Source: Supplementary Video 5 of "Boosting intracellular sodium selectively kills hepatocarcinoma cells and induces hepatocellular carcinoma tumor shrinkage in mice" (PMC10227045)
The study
The authors treat mouse and human hepatocarcinoma cell lines, normal mouse hepatocytes and tumour-bearing mice with monensin, an antibiotic ionophore that can carry Na+ across membranes along its gradient, and examine sodium levels, energy production, water exchange and cell viability.

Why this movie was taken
It is a representative live-cell recording of mouse hepatoma cells (Hepa1c1c7, called C1C7) exposed to 10 µM monensin in sodium-containing DMEM. Companion videos show untreated cells and cells in sodium-free medium. Single panel: a greyscale transmitted-light image with two fluorescence overlays. Green is ION NaTRIUM Green-AM, a dye loaded into the cells that reports intracellular Na+ (brighter when Na+ is higher). Violet/magenta is TO-PRO-3, a dye that does not enter intact cells and stains the nuclei of dead cells. Widefield microscope, 20x objective, 37 °C, 5% CO2. The methods state one recording every 30 min over 20 h; no clock is printed, and the time span of this 26-frame file is not stated. Scale bar 50 µm.

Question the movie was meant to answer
Do intracellular sodium signal, cell appearance and dead-cell staining change during monensin exposure, and if so when and in which cells?

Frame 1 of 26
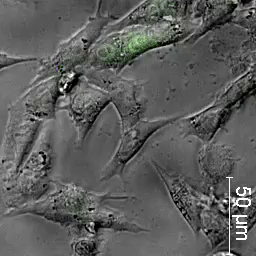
These mouse hepatoma cells normally keep their cytosolic Na+ roughly tenfold below that of the medium: the Na+/K+-ATPase spends ATP pumping out Na+ that leaks in or enters through transporters, and the resulting gradient powers nutrient uptake, pH control and volume regulation. Monensin bypasses this control by carrying Na+ inward in exchange for H+. It should load the cytosol with Na+ and make the pump work harder, and in other cells it also swells the Golgi and acidic compartments. The movie tests whether Na+ rises, and whether damage and death follow.

At this first time point the population looks alive and well attached. Most cells are flat and spindle-shaped or polygonal, with tapering processes that touch their neighbours, and several nuclei have clear outlines. ION NaTRIUM Green is faint in most cells, consistent with low Na+, but one elongated cell is clearly brighter and a few others glow weakly. That cell may hold more Na+ or may simply have taken up more dye. Dark granules, probably lipid droplets or vesicles, are already present, as is a compact refractile body that may be a dying cell or its remains. TO-PRO-3 marks only a speck near it and no whole nucleus, so membranes are largely intact. How long monensin has been present is not stated.

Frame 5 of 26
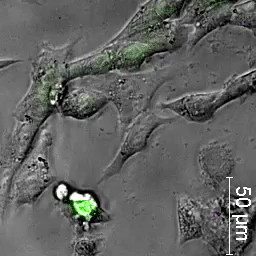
One cell rapidly loses its attachment while most neighbours remain spread. The flat, faint cell region noted earlier gives rise to a rounded, strongly ION NaTRIUM Green-positive body by frame 2. This body then leaves the surface on a leash of its own cytoplasm: a straight stalk holds it about 35 µm from its flattened base in frame 3, and a long, kinked and therefore slack tether about 50 µm away in frame 4. By frame 5 the distant body is gone and a lobed, blebbed mass as large as the original sphere sits on the base, so the tether probably contracted and drew the cell back. Actomyosin contraction with failing adhesion probably drives this, as in apoptotic-type blebbing; a failed division that began with mitotic rounding is possible. Na+ may have risen, but rounding also concentrates dye along the light path. TO-PRO-3 stains no nucleus in it, so its membrane probably still excludes the dye.

Elsewhere, several cells narrow or retract processes, including the spindle cell that loses its long tip after frame 3. The initially brighter elongated cell thins without brightening, so these frames show no uniform, sustained Na+ surge.

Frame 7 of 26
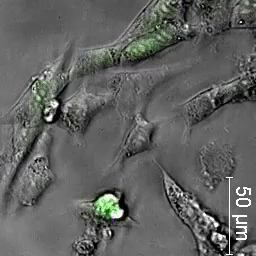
The monensin-exposed cells still remodel their shape and adhesions actively, while the rounded cell contracts further without clear loss of its membrane barrier. Its separate lobe is pulled in or shed by frame 6, leaving a compact, lumpy, strongly ION NaTRIUM Green-positive body on thin retraction fibres. A TO-PRO-3 speck appears at its edge in frame 7, but no nucleus fills. This could be an early local leak or merely stained debris, and it fits apoptotic-type contraction better than rapid lysis.

The broad cell near the scale bar draws in by frame 6, then extends a long pointed process by frame 7, so its retraction was not a one-way collapse. The cell beside the refractile body also puts out a small protrusion. Rounded, pale-centred profiles become clearer in the brighter elongated cells, perhaps vacuoles from monensin-driven osmotic swelling of Golgi or endosomes, although focus may contribute. Their Na+ signal stays moderate and patchy, with no population-wide rise.

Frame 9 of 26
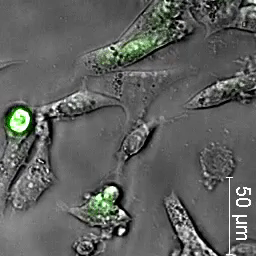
A second cell now gives up its spread shape, while the first rounded cell partly flattens again. The weakly ION NaTRIUM Green-positive cell beside the refractile body shortens and brightens in frame 8. By frame 9 a smooth, intensely bright sphere sits near its former place, most likely that cell, and the chain linking it to the elongated cells above has parted. Its smooth outline lacks the first cell's blebs, so mitotic rounding is as possible as early death; Na+ may have risen, but thickness again inflates the signal.

The first cell regains a low, pointed base and dims while still bearing blebs, unless that base belongs to a neighbour. Its TO-PRO-3 speck is gone by frame 8, which argues against the early leak suggested before. No nucleus stains anywhere.

Dark-rimmed vesicles become more conspicuous in the elongated cells and the thin flat cell by frame 9, which would fit monensin-swollen acidic compartments, though lipid droplets or focus could contribute.

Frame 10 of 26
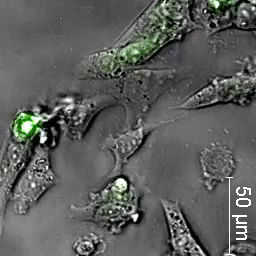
The second rounded cell loses its smooth contour and disturbance spreads to its contacts, while the first keeps respreading. The sphere becomes irregular and extends a strongly ION NaTRIUM Green-positive projection toward its spindle-shaped neighbour. That neighbour shortens into a rough, knobbly mass, and refractile lobes with little Na+ signal crowd their junction. Cortical contraction and blebbing probably drive this, although the owner of each lobe is unclear. No division is seen, so mitotic rounding becomes less likely for the sphere.

The first cell now has a broad, vesicle-rich, ruffled base, and its displayed signal falls by about 60%, with the rest around one refractile, rounded lobe. It may be recovering, or a living neighbour may be lying under or engulfing a dying cell's remains. The small central cell also flattens and extends a ragged lamella, so adhesion machinery still works.

A bright ION NaTRIUM Green patch returns in the group at the upper edge, where one also showed at frame 6 and then faded. This could be local Na+ loading or a rounded cell moving in and out of view. TO-PRO-3 still fills no nucleus.

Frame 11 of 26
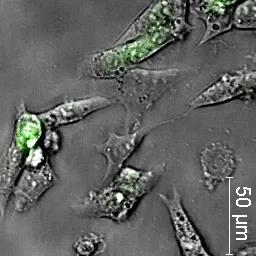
The cells around the second rounded cell regain shape and adhesion, so much of the last disturbance was reversible. The knobbly neighbour smooths into a tapered spindle that reaches toward the thin flat cell; its contraction was therefore not a commitment to death. The sphere becomes oval, with a small pointed process, and its ION NaTRIUM Green spreads more evenly over a larger area. Its summed signal hardly changes, although its brightest spots are saturated by refracted light, so the cell probably redistributes its dye as it flattens rather than exporting much Na+.

The refractile lobes consolidate into two compact granular bodies with little dye, probably shed fragments or dying-cell remains. The first cell spreads into a broader polygon, its Na+ signal now weak, around one small refractile inclusion that is bright without visible dye; this fits either recovery or a living cell holding engulfed debris.

Large dark-rimmed vesicles persist, and the upper-edge cell, still bright, extends a pointed process. Signal in the elongated pair strengthens slightly, but many cells stay dim, and no nucleus takes up TO-PRO-3.

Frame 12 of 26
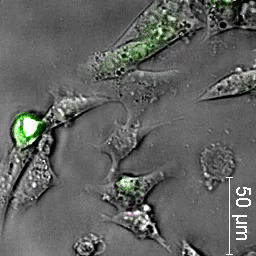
The second rounded cell has not recovered: it contracts again into a smooth, compact sphere. Its centre gleams because a sphere refracts transmitted light, so ION NaTRIUM Green can be judged only around it; there the summed signal is about 15% above the previous frame. Renewed thickness explains most of the brighter look, and any Na+ loading in this step is probably small. Repeated rounding suggests unstable adhesion and cortical tension rather than one orderly mitosis. One adjacent refractile body is no longer distinct, while the other elongates against the vesicle-rich polygonal cell; it may be a cell protrusion, so the earlier reading as fragments is less secure.

The first cell's mass resolves into two spread bodies. The upper keeps Na+ signal in a rounded lobe, while the lower has almost none. This unequal signal favours overlapping cells separating, or a neighbour moving in, over simple division. A faint TO-PRO-3 streak marks the lower body's edge but fills no nucleus.

The central cell loses its link to the right-hand spindle cell but extends toward the first cell. Signal in the elongated pair weakens slightly, again giving no population-wide Na+ rise.

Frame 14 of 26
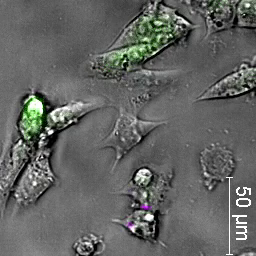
TO-PRO-3 now marks the first cell's site clearly, but which cell is dying there remains open. Compact patches, the strongest so far, appear between the two bodies and in the contracted lower one; they probably mark exposed, condensed DNA or nuclear fragments, though no whole nucleus fills. In the upper body the ION NaTRIUM Green-positive lobe rounds into a smooth sphere by frame 13 and loses more than half of its signal by frame 14, while the surrounding cytoplasm becomes ragged. The sphere keeps its outline and takes up no TO-PRO-3, so dye loss through a ruptured membrane is not shown; lower Na+, slow dye leakage or flattening could also dim it.

The second rounded cell stays spherical in frame 13, then elongates and looks dimmer, again without TO-PRO-3. The elongated pair brightens by about a third from frame 12 and holds that level in frames 13 and 14, with no change in its footprint, a better candidate for real Na+ loading; its crowded rounded profiles fit vacuolation. The central cell withdraws its process from the dying site but remains spread and dim, so responses still differ from cell to cell.

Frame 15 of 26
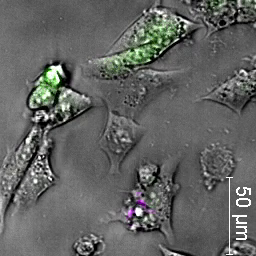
The dying site now shows more membrane failure or exposed DNA, but a living cell seems to be involved too. TO-PRO-3 spreads from two patches to several streaks around the granular lower mass, without filling a whole nucleus, while the sphere above loses its smooth outline and becomes a granular, unstained knob. The vesicle-rich body beside them has a sharp, tensioned edge and long processes at both ends. A spread neighbour lying against, or perhaps engulfing, the remains now fits better than one upper body simply breaking up.

The second rounded cell shifts toward the elongated pair and becomes two-lobed, with ION NaTRIUM Green looking stronger in the more refractile lobe. Late division or uneven contraction could explain this; neither lobe stains with TO-PRO-3. Its neighbour broadens into a vesicle-rich triangle, and the right-hand spindle cell extends a second process while its signal dims, so adhesion and motility persist. The elongated pair keeps its moderate Na+ signal without rounding, while many other cells stay dim.

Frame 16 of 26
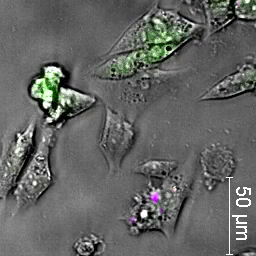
The second rounded cell contracts unevenly: its two lobes give way to an irregular cluster of refractile blebs, with ION NaTRIUM Green patchy between them. High cortical tension probably drives the blebs, which in other cells occur in apoptosis, in division and in ordinary detachment, so they do not by themselves show death. No pair of daughter cells emerges, which makes late division less likely. Thickness still confounds Na+, and TO-PRO-3 remains absent, so the membrane probably still excludes it. The triangular neighbour contracts against it and parts from the spindle cells below, yet keeps its thin tether toward the central cell.

At the dying site, the rounded knob spreads into a small spindle, indicating a living cell rather than debris. TO-PRO-3 streaks give way to one compact patch and smaller specks beside the vesicle-rich cell. DNA-containing remains being gathered or engulfed would fit, but no whole nucleus stains.

The elongated pair keeps its moderate signal while discrete dark vesicles stand out, consistent with vacuolation or lipid droplets. The right-hand spindle cell withdraws its second process, and the rounded cell at the upper edge, already in view, grows brighter.

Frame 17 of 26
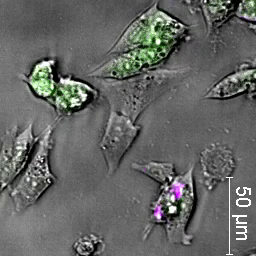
The second rounded cell pulls back from overt blebbing, so its contraction was not a one-way course. Its bleb cluster gives way to a smoother, curved body with a thin process, still free of TO-PRO-3. The adjoining triangular neighbour rounds into an oval and gains patchy ION NaTRIUM Green signal; Na+ entry is possible, but its new thickness could produce the same rise. A thin strand again joins the pair to the spindle cell below.

At the dying site, the granular remains now lie largely within the outline of the vesicle-rich cell, with two enlarged TO-PRO-3 patches. That cell keeps taut edges and long processes, which strengthens the case for engulfment, although remains lying on top, or death of this cell itself, cannot be excluded.

The elongated pair brightens modestly while still spread, and the lower cell shows more dark-rimmed vesicles, supporting Na+ loading with vacuolation. The central and thin flat cells stay dim and spread.

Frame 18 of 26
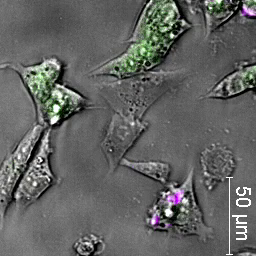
The second rounded cell and its triangular neighbour recover their adhesion together, so their rounding was again reversible. Both flatten into angular shapes and send out thin processes, and one of the spindle cells below lengthens to meet them. ION NaTRIUM Green dims as they thin, except around compact bright inclusions in the neighbour, so the frame 17 gain in that cell was probably mostly thickness. Neither takes up TO-PRO-3.

A new death candidate appears at the upper edge: beside the bright, rounded cell's Na+ signal, a faint TO-PRO-3 rim becomes a strong patch, suggesting local membrane failure or attached DNA-containing remains. Its nucleus cannot be judged because the cell is cut off.

The vesicle-rich cell broadens its base while still holding the TO-PRO-3-positive remains. Active spreading favours engulfment over its own death, though overlap remains possible. The small spindle reaches the central cell. The elongated pair reshapes without a further clear Na+ rise.

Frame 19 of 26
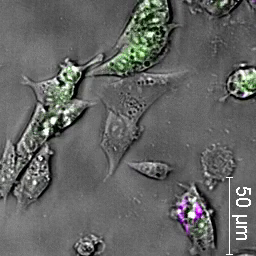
The right-hand spindle cell is the newest to lose adhesion: within one interval it withdraws its long taper and rounds into a compact body with a short stub. Large dark and pale profiles crowd its edge, probably vacuoles or blebs, and ION NaTRIUM Green intensifies, about doubling in total over the part in view, although thickness again confounds Na+. Only a trace of TO-PRO-3 touches its edge, so its nucleus probably still excludes the dye.

The vesicle-rich cell also narrows sharply and loses its broad base, while TO-PRO-3 extends along one flank and beside the bright inclusion. This weakens the engulfment case I drew from its spreading at frame 18; the cell itself may now be failing, though no whole nucleus fills. The stained patch at the upper edge has almost left view.

The recovered pair stays adherent but remodels: the upper cell pulls in its long process, forms a vacuolated knob and sends a blunt process toward the elongated pair. A spindle cell pushes up against its neighbour. The elongated pair shows more crowded, rounded profiles as it reshapes, but its Na+ signal holds level. The central and thin flat cells remain dim and spread.

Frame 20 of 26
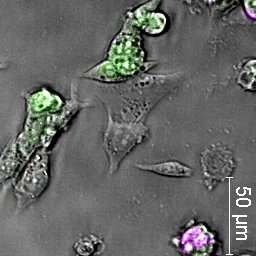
The mass at the first dying site contracts and takes on much more TO-PRO-3. The vesicle-rich cell collapses from a narrow, tapered shape into a blebbed ball, and staining expands from patches along its flank to fill most of that body, the broadest so far. Contraction first, then loss of the membrane barrier, would fit apoptotic-type death of this cell ending in secondary permeabilization. A small margin of the ball, however, stays unstained and keeps faint ION NaTRIUM Green, so a living cell rounding up around or beneath stained remains is still possible.

Contraction also reaches the elongated pair, which had stayed spread. It shortens and narrows to a neck, with a smooth sphere protruding beside it and large vacuole-like profiles crowding the main body. ION NaTRIUM Green intensifies there and in the upper cell of the recovered pair, which rounds into a bright cap; Na+ loading is plausible, but thickness rises too. Neither takes up TO-PRO-3.

The rounded right-hand cell drifts further out of view, leaving mainly its vacuole-filled side, so its lower signal cannot be read as dye leakage. The central and thin flat cells stay dim and adherent.

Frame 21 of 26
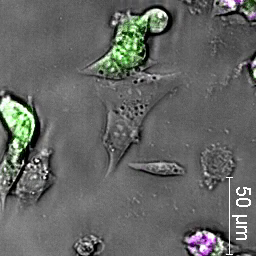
The brightest cells contract further while their membranes still appear to exclude TO-PRO-3. The formerly recovered pair draws together into one thick, curved body, and ION NaTRIUM Green, confined mainly to the upper cap at frame 20, becomes intense through most of it. Actomyosin contraction and weakened adhesion probably drive the shape change; Na+ loading may accompany it, but thickness remains a confounder. The elongated pair also brightens, by about a fifth, although its main body narrows only modestly and its foot stays spread, making real Na+ gain more plausible there. Its smooth sphere stays attached and dims by about a third, and small blebs crowd its upper end.

The lower spindle cell separates from the contracting pair yet spreads into a polygon, so neighbours respond differently. The central and thin flat cells stay dim and adherent.

The body at the first dying site keeps strong TO-PRO-3 staining over most of its area, but the unstained margin beside it still holds a little ION NaTRIUM Green, which suggests two bodies rather than one dead cell. New staining appears in the upper-edge cluster and faintly beside the largely cut-off right-hand cell, fitting further membrane failure, though whole nuclei cannot be judged.

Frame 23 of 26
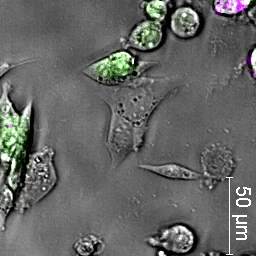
The elongated pair now breaks up its shared, spread form. By frame 22 it becomes a chain of rounded bodies, and by frame 23 these separate, joined at most by thin stalks, above a compact, strongly ION NaTRIUM Green-positive foot. The bodies are nearly cell-sized, so separation of overlapping or divided cells seems as likely as apoptotic fragmentation. None takes up TO-PRO-3. Between frames 22 and 23 the middle body and the sphere each lose about half their signal while staying rounded, so rounding alone does not make a cell bright; lower Na+ or loss of dye through a barrier that still excludes TO-PRO-3 could explain it.

The other thick, bright pair broadens and sends out two pointed processes, retaining patchy Na+ signal with only a TO-PRO-3 speck. Its contraction was again partly reversible.

At the first dying site, the stained mass disappears by frame 22, leaving a rounded, blebbed, unstained cell with faint Na+ signal. Permeabilized nuclei rarely clear this dye, so the stained remains probably detached from, or lay over, a separate cell. The upper-edge body meanwhile stains broadly, strengthening the case for death there, and TO-PRO-3 also lines the cut-off right-hand body. The thin flat cell stays dim and adherent.

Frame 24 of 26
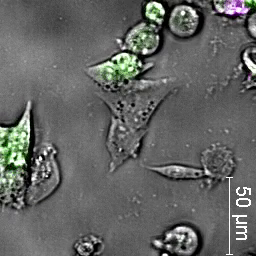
The brightest cells keep changing shape without losing their membrane barrier, so high ION NaTRIUM Green signal and death remain separable here. The thick pair withdraws one of the two processes it sent out by frame 23 but keeps the other, with a taut, concave edge between; its signal stays strong around crowded round profiles, and its TO-PRO-3 speck is gone. Contraction against a remaining adhesion would explain this shape. The adjoining polygonal cell spreads a smooth, thin margin while refractile granules gather on its other side, so it still has working motility and little Na+ signal.

The elongated pair's former bodies stay round and unstained. Its bright foot bulges into a dome, with dark vesicles left along the flatter edge, so vacuolation and Na+ loading remain plausible, though thickness contributes.

TO-PRO-3 shrinks to part of the upper-edge body and to a speck beside the right-hand remains, now ring-like; remains shifting or breaking up is likelier than membrane repair. The vesicle-rich thin flat cell stays dim and spread, which argues against a uniform response even this late.

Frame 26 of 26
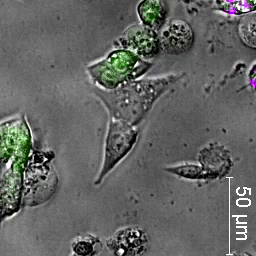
By the end, the flat cells still move and separate while loss of the membrane barrier stays confined to a few bodies. The border between the thin flat cell and the central cell, which had pressed close below it, sharpens by frame 25; the central cell briefly extends a side process and then draws into a tapered spindle, joined to its neighbour at a narrow neck. Neither cell rounds first, so these long-separate neighbours are parting rather than dividing. The thick, ION NaTRIUM Green-positive pair also opens a cleft, while its dim neighbour rounds into a smooth bulge beside granular material, perhaps from swelling or weakened adhesion.

Focus shifts at frame 26, reversing vesicle contrast, so dark vesicles alone are weak evidence for vacuolation. The elongated pair's foot and the thick pair keep their Na+ signal undiminished through this shift, whereas the former sphere has become nearly dye-free. TO-PRO-3 marks only the upper-edge body and a compact right-hand body; the brightest cells and the round chain exclude it. Na+ loading thus remains plausible but uneven, and this movie cannot show that it causes the deaths.

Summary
Hepatoma cells keep Na+ low by ATP-driven pumping, and monensin should challenge this by carrying Na+ inward in exchange for H+; at 10 µM it raises cytosolic Na+ in neurons (PMC6801571). At the stated 30-min interval, 26 frames would span about 12.5 h, but the file's timing is unconfirmed. The cells began spread and in contact, mostly with faint ION NaTRIUM Green and intact membranes (frame 1). From frames 2 to 12, individual cells rounded, blebbed and brightened, and some respread. Compact TO-PRO-3 patches appeared at the first dying site by frame 14; a mass there stained broadly at frame 20, then disappeared by frame 22, leaving an unstained rounded cell. The elongated pair brightened while spread (frames 13–17), contracted (frame 20) and became separate rounded bodies by frame 23. By frame 26 much of the initial cell network had been lost, and TO-PRO-3 marked two edge bodies. Bright contracted cells still excluded it, while dim flat cells stayed adherent. Thus shape control and adhesion failed cell by cell, with membrane failure confined to few bodies.

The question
Partly. Cell appearance clearly changes: spread cells in frame 1 give way to contracted, blebbed or rounded ones in frames 10, 16, 20 and 26, although some recover. Na+ signal rises unevenly. The best evidence is the elongated pair: in frames 13–17 its mean signal is about 1.6 times that of frames 1–8 over an unchanged footprint. Most brighter peaks accompany rounding, when thickness, dye concentration and refracted light confound Na+. Dead-cell staining becomes substantial only from about frame 14, at the first dying site, then at the upper edge (from frame 18) and right edge (from frames 21–22). Cells with high signal often exclude TO-PRO-3, and dim cells persist, though their Na+ lies below what the display shows. The companion movies (one field, seven frames each) add context. TO-PRO-3 covers far more area with monensin and Na+ than in untreated cells or with monensin in Na+-free medium, which fits Na+-dependent monensin injury. Yet in all four, untreated included, rounded cells respread and the green signal falls, so rounding and brightness are not specific to monensin. The opposite trend here may therefore be particular to this field or stage, and Na+-caused death is not established.

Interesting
First, the second rounded cell contracted and respread repeatedly (frames 9–18), with little change in summed Na+ signal while rounded (frames 9–14). Actomyosin tension or energy stress may make adhesion unstable. The reversals are clear, the mechanism is a guess; ROCK or myosin inhibitors with an ATP reporter, in treated and untreated cells, would test it.

Second, TO-PRO-3 patches need not mark the death of the cell that carries them. Here stained remains vanished and an unstained cell was left (frames 20–22), and in the companion monensin movie many spreading cells hold small stained patches, which become fewer late. Engulfed or overlying remains would fit; apoptotic cells can also admit this dye through pannexin-1 channels (PMC11335860). I am confident of the pattern, not of its cause; a membrane label on each cell with a caspase reporter would separate these.

Third, one rounded body from the elongated pair lost about 85% of its ION NaTRIUM Green signal between frames 20 and 26 while staying round and free of TO-PRO-3. It may have restored low Na+, or leaked the Na+ dye before larger membrane damage; flattening is unlikely. My confidence in the loss is good, in its cause low. A second retained cytosolic dye, a ratiometric Na+ dye and monensin washout would distinguish them.

